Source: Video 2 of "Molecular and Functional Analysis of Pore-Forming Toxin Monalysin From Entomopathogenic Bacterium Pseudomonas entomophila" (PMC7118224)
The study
The authors purify the toxin Monalysin from the insect-infecting bacterium P. entomophila in its uncleaved pro-form, convert it to the cleaved active form with trypsin, and study both forms with cell and fly assays, electrical recordings and high-speed atomic force microscopy (AFM).

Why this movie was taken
It is part of the description of the toxin in solution, for comparison with a similar film of the pro-form. Purified active (trypsin-treated) Monalysin lies on a flat mica surface in PBS buffer at room temperature; there are no cells. A fine tip taps across the sample line by line. Colour is height, not fluorescence: brighter is higher. Both panels show the same scan at two height scales, 0-15 nm and 0-6 nm; the caption's left/right order seems reversed, as the dimmer left panel fits 0-15 nm. Each panel is 100 × 100 nm (100 × 100 pixels), 0.25 s per frame; the printed clock runs from 0.25 to 14.00 s.

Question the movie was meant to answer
What do active Monalysin molecules look like on mica in this buffer, how high are they, and how do they arrange and behave over time?

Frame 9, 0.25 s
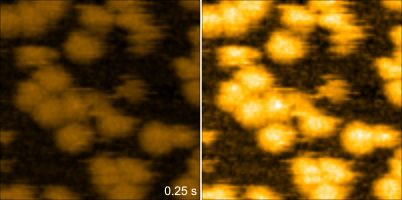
Monalysin is a β-barrel pore-forming toxin that P. entomophila uses to damage insect gut cells. It is made as an inactive precursor, and proteolysis removes a propeptide, freeing the toxin to insert into membranes. In earlier work the recombinant toxin formed a single species of about 18 subunits in solution (PMC3182943), and structural work describes the pro-form as stacked rings that shield the membrane-inserting segments. Here trypsin has already done the cutting, but mica offers no bilayer to insert into, so the film probes whether activated toxin stays assembled in buffer, how tall it is, and whether it moves, associates or falls apart.

At the start, the toxin is already present as compact, rounded particles, roughly 15-20 nm across including broadening by the tip, and mostly about 4.4 nm above the mica. That is far too wide for single trypsin-cut subunits of 26.5 kDa (PMC3182943), so most are probably oligomers; subunits and a central pore are not resolved. Some particles stand alone, while others touch in clusters of several, each keeping its own summit, which suggests they abut rather than fuse. One fainter, lower particle beside the main cluster may be a smaller assembly or one loosely held. Its ragged outline, and those of a few neighbours, suggest movement between scan lines, while the smoother particles seem better anchored.

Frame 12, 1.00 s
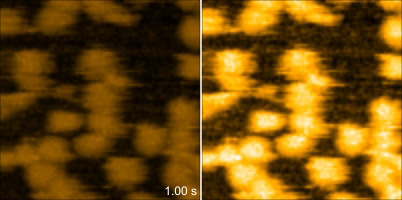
Active Monalysin is held only loosely on the mica: within 0.75 s its particles have rearranged across most of the field. The main cluster has broken up, and a column of touching particles now runs through the centre, with separate particles beside it. Neighbours shift relative to one another, so stage drift alone cannot explain this. Many particles have streaked or abruptly cut edges because they move while being scanned, so most individuals cannot be followed with confidence. One rounded particle toward the lower right is an exception: it has a counterpart within a few nanometres in every scan, so it may be held more firmly. Free oligomers in solution would diffuse far too fast to image, so the others are probably adsorbed weakly and sliding or hopping along the surface, perhaps nudged by the tip.

Most contacts between particles are therefore short-lived, and the clusters look like crowding more than stable aggregation. The particles themselves keep a similar width and a height of about 4-5 nm, with no clear sign of falling apart into subunits. My earlier suggestion that smooth outlines mark better-anchored particles now looks weak, since smooth particles in the main cluster were displaced too.

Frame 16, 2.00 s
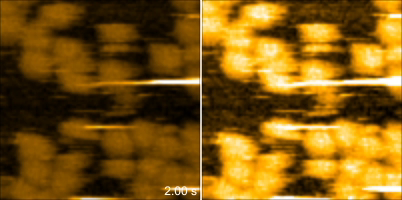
Active Monalysin keeps regrouping without visibly coming apart. Over this second the central column gives way to a winding chain, and by 2.00 s many particles are packed into a raft on one side, another group lies opposite, and a band of nearly bare mica separates them. Such open gaps beside tight contacts suggest weak lateral attraction between oligomers, so my crowding explanation may be incomplete, though tip pushing could also herd them.

Some motion is faster than a frame. Near the upper middle, one particle is sliced by strips of bare mica, so it, or successive particles, left and returned within a few scan lines, roughly 10 ms. Elsewhere the rounded summits keep their width and 4-5 nm height, with no resolved pore. The streaks off the top of the height scale last only a line or two, so they are probably brief tip disturbances or material caught by the tip, not taller assemblies.

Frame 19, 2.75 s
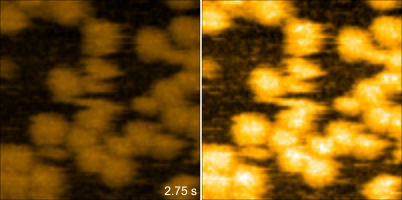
Active Monalysin's raft proves short-lived: by 2.75 s it has loosened into open, branching chains and single particles, and toxin now occupies the band of mica that was nearly bare. The band stayed mostly open until about 2.50 s, when one particle appeared there in slices, so it was refilled within a fraction of a second, by sliding from either side or by landing from solution. If neighbouring oligomers attract each other, the attraction is too weak to hold a packed array; weak mica binding and tip pushing probably reshuffle them continually.

The ragged, pointed edges of the central particles show motion during scanning, whereas a rounded neighbour stayed put long enough to be imaged whole. Most particles remain about 15-20 nm wide and 4-5 nm high, so the group disperses while its oligomers apparently stay intact. Near 2.50 s, an off-scale patch at the raft's edge spanned several scan lines, longer than I described for the streaks; loosely held material is possible, but it is gone now.

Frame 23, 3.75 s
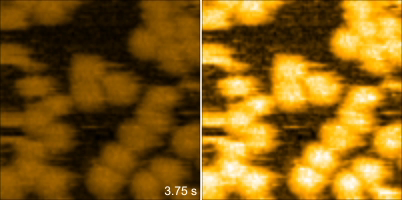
Active Monalysin associates reversibly around a few oligomers that stay put. At 3.00 s a touching pair stands at one corner; others join it as a compact group by 3.25 s, stretch into a looser chain at 3.50 s, and pack densely again by 3.75 s. The pair keeps its place and its spacing of about 11 nm throughout, so it looks like a fixed nucleus that gains and exchanges neighbours.

A file of about five also forms. Three particles in a row at 3.50 s have similar counterparts at 3.75 s, now joined to two more below, and the middle oligomer's place was already filled at 3.25 s, though identities remain uncertain. Some oligomers or contacts therefore last longer than I implied. Firmer hold on the mica could explain the fixed places; weak lateral attraction, crowding and tip pushing could all bring the others alongside.

In the central trio, a lower seam still separates neighbours, so they touch without visibly merging. The toxin probably reshuffles as intact oligomers: heights remain about 4-5 nm. Structural work describes the pro-form as two stacked nine-subunit discs, but this height alone cannot show whether activation has separated them.

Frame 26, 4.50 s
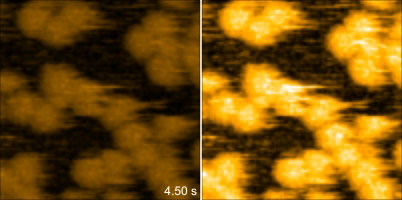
Active Monalysin holds a few places while most of its contacts turn over. The corner raft keeps its place and its left edge through the whole 0.75 s, though it looks smaller by 4.50 s, so I was too quick to call packed groups short-lived. The touching pair on its edge is there in every scan. Elsewhere turnover is faster: the central trio is gone by 4.00 s, and the file joins a branched group then and has dissolved by 4.25 s. Yet the place of its middle oligomer stays filled, first within a packed group and by 4.50 s within a new chain that slants the opposite way. A fresh trio sits near the top left.

A place that stays filled while every neighbour changes is better explained by firm hold on the mica than by the number of contacts, although a replacement each time cannot be excluded. The raft's outer members may still be steadied by several weak contacts. The chain's change of slant gives no sign of steady herding by the tip, but the tails on the same side of several particles at 4.50 s suggest tip dragging or lagging height tracking. Individual summits remain about 4-5 nm high, with no visible disassembly.

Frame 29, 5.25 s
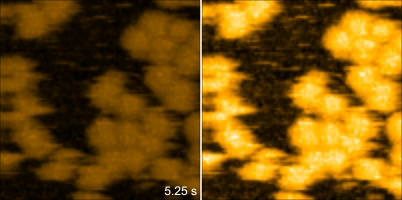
Active Monalysin now shows its two behaviours side by side: a persistent raft at the upper right and constant exchange elsewhere. The raft keeps its left edge throughout, where the touching pair remains, and by 5.25 s low seams outline its individual particles, packed around one another, with a slanted pair just below. Neighbours may help to hold its members, but they are not required: in the lower centre one place stays filled as the slanted chain around it breaks up. That place and the raft's pair creep sideways together by only a nanometre or two, as slow stage drift would carry oligomers fixed to the mica.

Summit spacing inside the raft is roughly 10-14 nm, a better guide to oligomer size than my 15-20 nm outlines, which the tip broadens. That is still far too wide for close-packed single subunits.

Outside the raft, the slanted chain breaks into singles, pairs and short files by 4.75 s, and the top-left trio is also lost. By 5.25 s a second packed group fills the lower centre, around the filled place, leaving bare mica to its left. Several edge particles remain ragged or sliced, so they are still mobile, while heights stay about 4-5 nm.

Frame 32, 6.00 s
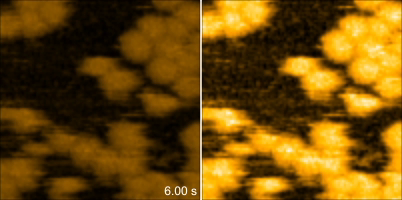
Active Monalysin's raft at the upper right keeps exchanging contacts at its rim while its core stays in place. By 5.75 s a short file of particles curves down from its left edge, near where a chain stood at 5.50 s. By 6.00 s a narrow strip of mica separates the raft from a pair that may be part of that file. The raft's outline and some inner summits also shift, but the touching pair at its left edge remains, so it is a loosely packed, adjustable patch around fixed members, not a fixed lattice.

The lower-centre group, also closely packed at 5.25 s, opens into branched chains within 0.25 s and leaves a slanted chain by 6.00 s. Packing alone therefore does not ensure persistence. One oligomer's place there is nevertheless filled in every scan, ending as the chain's raised end, which again points to local mica binding. Neighbours beyond the scan may help to steady the raft.

The left-hand column also disperses, leaving a broad bare area. Flattened particles nearby were probably cut short by moving mid-scan, because most others keep their usual width and 4-5 nm height.

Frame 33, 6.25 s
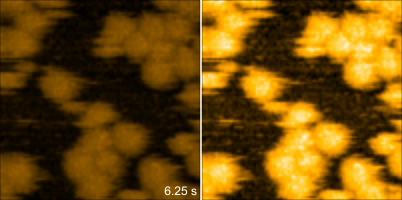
Active Monalysin oligomers keep exchanging places faster than one frame, and in this single 0.25 s step even the upper-right raft has been remodelled around its core. Its left edge now reaches about one particle width farther out, because a new particle has joined there, while its lower flank has opened. The two touching oligomers that marked the old edge still have close counterparts, about 11 nm apart, so exchange is confined to the members around them.

A rounded particle now sits in the mica left bare at 6.00 s. The nearest particles then were roughly 20 nm away, so it either slid at least that far or landed from solution. The slanted chain below has given way to a compact group whose summits remain distinct, consistent with brief, reversible contacts; the oligomer at the chain's raised end keeps its place on that group's flank.

The thin, lower bridge between two central particles spans only a few scan lines, about 10 ms. It is probably an oligomer caught in passing rather than a released subunit, since whole particles still stand about 4-5 nm high.

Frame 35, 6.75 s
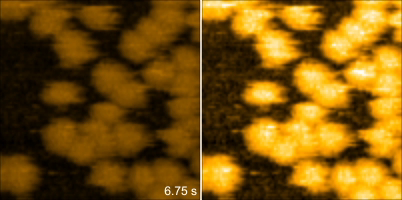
Active Monalysin's upper-right raft opens within half a second, but not all of it leaves. At 6.50 s it still joins a broad chain; by 6.75 s a slanted file of about three oligomers stands apart from the particles along the right side. Two of that file occupy the places of the touching pair at the raft's old left edge, so the raft's loosely held members dispersed around a fixed pair. The lower group swells into a dense, branching patch at 6.50 s, then separates into an arc and a row beneath it. One end of the arc fills the lower-centre place that was occupied before. Most contacts form and break within a frame or two even where neighbours are many.

The particle at the lower left also keeps its place through all three scans, with bare mica on its visible sides. Its hold probably comes from the surface, although neighbours beyond the scan could help. This favours uneven mica binding over packing as the cause of persistence. A particle caught as a thin slice at 6.50 s has a fuller counterpart nearby at 6.75 s, again suggesting mid-scan motion rather than disassembly, and heights remain about 4-5 nm.

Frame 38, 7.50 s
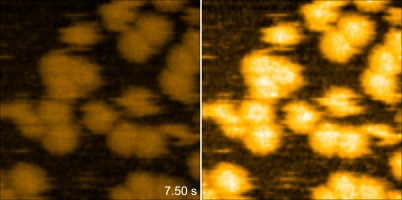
Active Monalysin's chains keep forming and breaking, but two touching pairs outlast them. The earlier arc and single particles join a branched chain by 7.00 s, which becomes a zigzag at 7.25 s and breaks into compact groups and singles by 7.50 s. In the upper-right file, the two oligomers inherited from the raft hold the same place throughout while a third is gone by 7.25 s. A lower-central pair also keeps its position from 7.25 to 7.50 s, although the chain leading to it disappears; the place of its inner member was already filled at 7.00 s.

Because both pairs stay put, firm mica sites could explain them as well as a stronger partner contact. The seam and the 10-13 nm summit spacing suggest adjoining oligomers, not fusion.

The lower-left particle persists as a neighbour arrives by 7.00 s and is no longer beside it by 7.50 s, when it has shifted a few nanometres itself. This supports surface anchoring that resists movement without fully preventing it.

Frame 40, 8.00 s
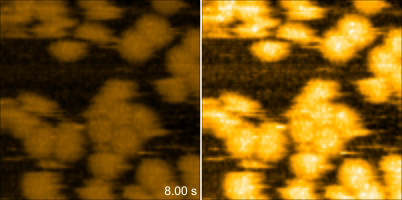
Active Monalysin's upper-right pair is now its steadiest association, while most other contacts turn over within one or two scans. Its two oligomers keep their place and seam as a new chain forms at centre by 7.75 s and condenses into a compact group by 8.00 s. The lower-central pair loses its outer partner by 7.75 s, but the inner member's place is still filled, first within the new chain and then within the compact group. Partner contact is therefore not what keeps that place occupied, and a firm mica site remains the simplest explanation. The likely counterpart of the lower-left particle, by contrast, slides several nanometres, so its anchoring is weaker than I suggested.

At 8.00 s, a crowded group at the upper left ends abruptly along one scan line, and a flat-topped particle begins just below. The upper-right pair crosses that line undisturbed, so neighbouring oligomers probably left almost together, perhaps knocked by the tip. Within the central group, one oligomer has a rounded outline about 12 nm across, matching the earlier spacing; no pore is resolved, and heights remain about 4-5 nm.

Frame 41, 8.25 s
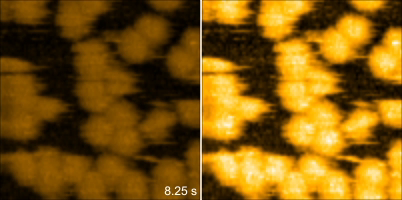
Active Monalysin refills cleared mica within one scan. A column of about three or four oligomers now occupies much of the strip left bare at 8.00 s, linking the top group to the central one. They may have slid in from neighbouring groups or landed from solution; either way, whatever emptied the strip did not exhaust the mobile toxin.

The upper-right pair again keeps its place, seam and roughly 11 nm spacing. At the base of the central group, two adjoining summits also have close counterparts from 8.00 s, so part of that group survives while its top is replaced. The lower-left oligomer, by contrast, no longer sits where it did: a packed row of about six now runs along the bottom, leaving that corner bare. Its site was therefore not a lasting anchor.

A one- or two-line cut through the left group implies a brief displacement or tip disturbance, not disassembly, because summits remain about 4-5 nm high.

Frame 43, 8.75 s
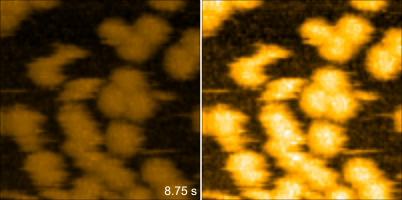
Active Monalysin keeps redistributing around a few slower sites, and its upper-right pair now gains a partner without being displaced. The two oligomers hold their place and seam at 8.50 s, and by 8.75 s a third touches one of them, forming a V. One summit at the base of the central group also has close counterparts in all three scans, finally standing apart with bare mica around it. If this is the same oligomer, surface hold could explain its persistence better than its neighbours.

Elsewhere, the left group has vanished by 8.50 s, while toxin packs below into a raft. Several oligomers there enclose mica roughly 12-15 nm wide; this is a gap between whole particles, not a toxin pore. By 8.75 s, the raft has opened into a winding chain, and a compact trio has formed at centre with 12 nm spacing. A crescent-shaped particle was probably moving mid-scan, since complete particles remain about 4-5 nm high.

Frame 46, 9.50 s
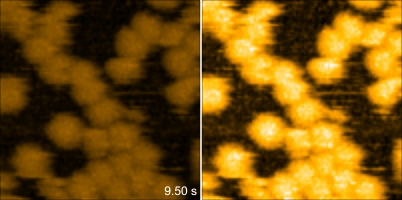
Active Monalysin assembles a long chain within one scan while a few oligomers hold their ground. At 9.25 s mostly bare mica separates a cluster near the top-left corner from the central chain. By 9.50 s a slanted file of about six spans that gap and runs into a packed raft below, so mobile oligomers probably slid in or landed from solution.

The upper-right pair keeps its spacing, shifting only a few nanometres; its third partner is gone by 9.00 s, and by 9.50 s other particles link it in an arc to the right-hand group. One member of that group also keeps its place.

The central oligomer that stood alone at 8.75 s has close counterparts in a row, a branched group and finally the raft. If it is one oligomer, its neighbours are replaceable, supporting surface hold. The compact trio beside it lasts less than one scan, so close packing alone does not stabilise contacts. Thin slices at 9.00 s suggest mid-scan motion; summits remain about 4-5 nm high.

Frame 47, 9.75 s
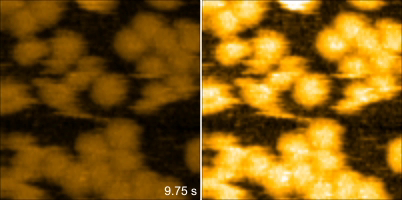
Active Monalysin's long chain proves as brief as its assembly was fast: within one scan the slanted file breaks into separate particles and ragged fragments, with a band of bare mica between them and the raft below. One rounded oligomer now stands alone about 10 nm from the nearest former chain position, so it may have slid there or replaced a departed neighbour. Beside it, another particle trails a thin, slanted tail toward the raft over several scan lines, probably because it moved during those roughly 20 ms.

The upper-right pair again keeps its place and spacing, while the arc around it fills into a compact group. A summit at the raft's upper edge also has a close counterpart, although the chain above it has gone and toxin now packs along the raft's left side. This again suggests uneven surface hold with replaceable neighbours. Most summits remain about 4-5 nm high; a taller patch is cut off by the top edge, so its nature is unclear.

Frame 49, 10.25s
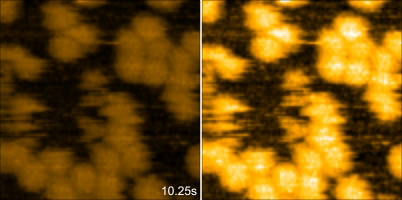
Active Monalysin packs tightly around its steady upper-right pair, then partly unpacks, and the pair stays put. At 10.00 s about ten oligomers form a raft there with low seams between its summits; by 10.25 s about five remain as a compact rosette, separated by a narrow strip from a chain along the right side. The pair keeps its place at the rosette's rim, consistent with strong local surface hold and a fringe that exchanges neighbours.

The site at the lower raft's upper edge tells a similar story. Its neighbours withdraw into a row below by 10.00 s, leaving a slanted, elongated particle or pair nearly alone; by 10.25 s toxin fills in as a column through the same spot. Identity is uncertain, but occupancy outlasts the surrounding contacts.

On the left, a solid group at 10.00 s is sliced by strips of mica at 10.25 s, so oligomers probably come and go within milliseconds. Small, lower patches beside the column are probably also mobile oligomers, though fragments cannot be excluded; whole particles remain about 4-5 nm high.

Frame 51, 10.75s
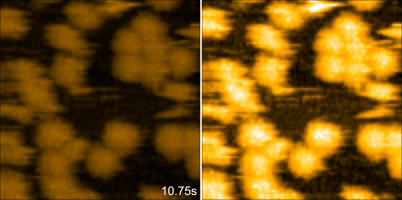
Active Monalysin now holds a larger group together: the rosette of about five oligomers around the steady upper-right pair keeps its arrangement and roughly 12 nm spacing for the full half second. The right-hand chain joins it at 10.50 s and has broken into a rounded neighbour and thin, tapered slices by 10.75 s. I therefore drew the exchanging fringe too close to the pair. Firm mica hold and mutual contacts could both contribute here.

Elsewhere turnover remains fast. The central column becomes a zigzag chain by 10.50 s, then leaves two touching oligomers flanked by bare mica. The upper one lies close to a site occupied in all three scans, though it may not be the same oligomer.

In the lower-left group, a noticeably smaller particle is wedged between full-sized ones. It is probably an oligomer caught moving, but a smaller assembly is possible. Most summits stay about 4-5 nm high, while a tapered patch near the top edge exceeds 6 nm and was probably moving.

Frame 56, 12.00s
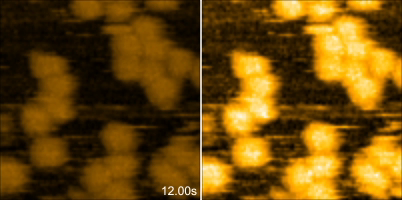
Active Monalysin's rosette behaves like a stable core with an exchanging rim. By 11.00 s it gains oligomers on its right and a protrusion on its left. At 11.25 s it is a compact raft of about seven, with summits still near 12 nm apart. By 12.00 s the upper right has opened and one oligomer hangs below, yet several core summits lie close to their 10.75 s places. The fringe is probably held by weak, reversible contacts.

In the lower centre, a second site stays occupied while its partners change: a chain at 11.00 s, one tapered neighbour at 11.75 s, then a group below. This favours local mica hold, though replacement by another oligomer remains possible.

On the left, files rearrange at each scan, leaving a chain of four and one rounded oligomer by 12.00 s. The field-wide bands at 11.25 s were probably a tip disturbance; summits remain about 4-5 nm high, without visible disassembly.

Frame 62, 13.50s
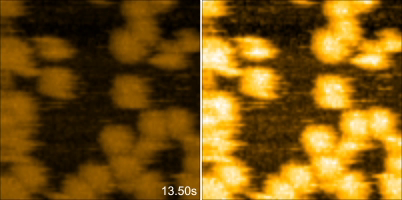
Active Monalysin's rosette comes apart one or two oligomers at a time, leaving the pair it had gathered around. It loses its hanging oligomer by 12.50 s and at 12.75 s forms a clear square of four beneath a short column, with low seams between members. The old upper-right pair is still there: one oligomer is the square's upper-left member and its partner, about 11 nm away, is the base of the column. A streak above 6 nm crosses the square's upper-right member in that scan, and that oligomer is gone by 13.00 s, perhaps knocked loose by the tip. The lower two have left their places by 13.25 s, while the pair stays joined. The stable core I described was therefore really these two, and the other members were only longer-lived neighbours. A thin slice below then, and a whole oligomer nearby at 13.50 s, suggest one in transit that settled or was replaced.

The lower-centre site stays occupied throughout, even at 12.75 s with bare mica around it, strengthening the case for local surface hold. On the left, groups still re-form each scan. Summits remain about 4-5 nm high, so contacts between oligomers are being lost, with no sign that the oligomers themselves disassemble.

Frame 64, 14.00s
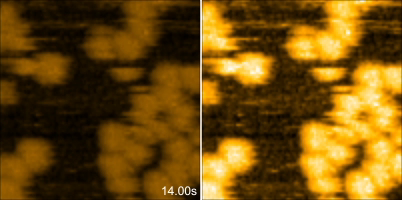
Active Monalysin ends the film still exchanging neighbours around a few oligomers that hold their places. Both members of the old upper-right pair stay put, one at the rosette's former upper-left corner and one at the base of the column above it. By 13.75 s a new partner sits about 12 nm to the left of the first, and it remains at 14.00 s, while an oligomer on the pair's other side is lost. The lower-centre site also stays occupied as its surroundings become a large, branching raft of a dozen or so oligomers, with low seams and irregular gaps of mica between them.

The oligomer below the old rosette had not settled, as I suggested: only thin slices appear near there afterwards, so it, or its replacements, keeps moving mid-scan. On the left, a ragged particle enters bare mica at 13.75 s and is gone by 14.00 s, while the column beside it largely clears.

Over the whole film, most summits stay about 4-5 nm high. Activated toxin therefore probably remains oligomeric on mica, combining weak, reversible contacts with very uneven surface hold: most oligomers move within one scan, while the pair and the lower-centre site outlast every change around them. No ordered lattice or pore is resolved, and tip influence cannot be excluded.

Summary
Monalysin is a β-barrel pore-forming toxin that trypsin activates by removing a propeptide. With no bilayer to insert into, the activated toxin stays on mica as compact, rounded particles that are probably oligomers. Most touch, separate and regroup within one or two scans: clusters at 0.25 s have largely rearranged by 1.00 s, a raft at 2.00 s loosens by 2.75 s, and a slanted chain appears by 4.50 s. A few do not move. Two touching oligomers at the upper right keep their place and about 11 nm spacing from 3.00 to 14.00 s. They sit at the edge of the raft that opens by 6.75 s, stand nearly alone at 7.25-8.50 s, belong to the rosette present by 10.25 s, and remain after it comes apart from 12.50 s. A lower-centre site, about 50 nm away, is filled in every scan from about 3 s, and probably earlier, while its neighbours change. The pair and this site creep sideways together by about 10 nm between 3 and 9 s, as stage drift would carry oligomers fixed to the mica. The toxin therefore probably combines weak, reversible contacts with very uneven surface hold. Sliced outlines show motion within a scan, some of it possibly driven by the tip.

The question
The movie largely answers this. Active Monalysin appears as rounded particles about 15-20 nm wide with tip broadening, but typically 10-14 nm between touching summits (7.50, 9.75 s). Summits stand 4.4 nm above the mica (mostly 4.0-4.7 nm), and both height scales agree. In the companion pro-form film the summits are much taller, about 12 nm, and scans change less from one to the next. Active particles arrange as singles, pairs, chains and rafts, never an ordered lattice (4.50, 9.75, 14.00 s), and reshuffle without visible disassembly. Subunits, a pore and subunit number are not resolved here; the companion low-salt film, at finer sampling, shows active toxin as rings with a central depression. Most identities are uncertain between scans.

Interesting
First, the pair and the lower-centre site outlast all their neighbours, with or without close packing. I am confident of the occupancy, and fairly confident that the hold is on the mica, but replacement by identical oligomers between scans is possible. Oligomers may differ in orientation or activation, or the mica may vary. Faster scans, and films that vary salt and tapping force, would help separate these.

Second, oligomers touch repeatedly at about 12 nm spacing without merging, including a square of four at 12.75 s. Touching is somewhat more common than in simulated non-attracting discs at the same coverage, but motion blur and tip dragging could bias that comparison. Weak attraction could help toxin gather on membranes. Confidence is low to moderate. Measuring contact lifetimes at several toxin densities and on lipid bilayers would test it.

Third, activation goes with a large loss of height, from about 12 to 4.4 nm between the companion films, with little spread among active particles. The pro-form is described as two stacked nine-subunit discs, and earlier light scattering found about 18 subunits (PMC3182943), so active particles might be single discs. The active height is less than half, however, so compression or refolding may also contribute. I am confident of the difference, but the interpretation is a guess. Mass photometry or cryo-EM of the same active sample would test it.

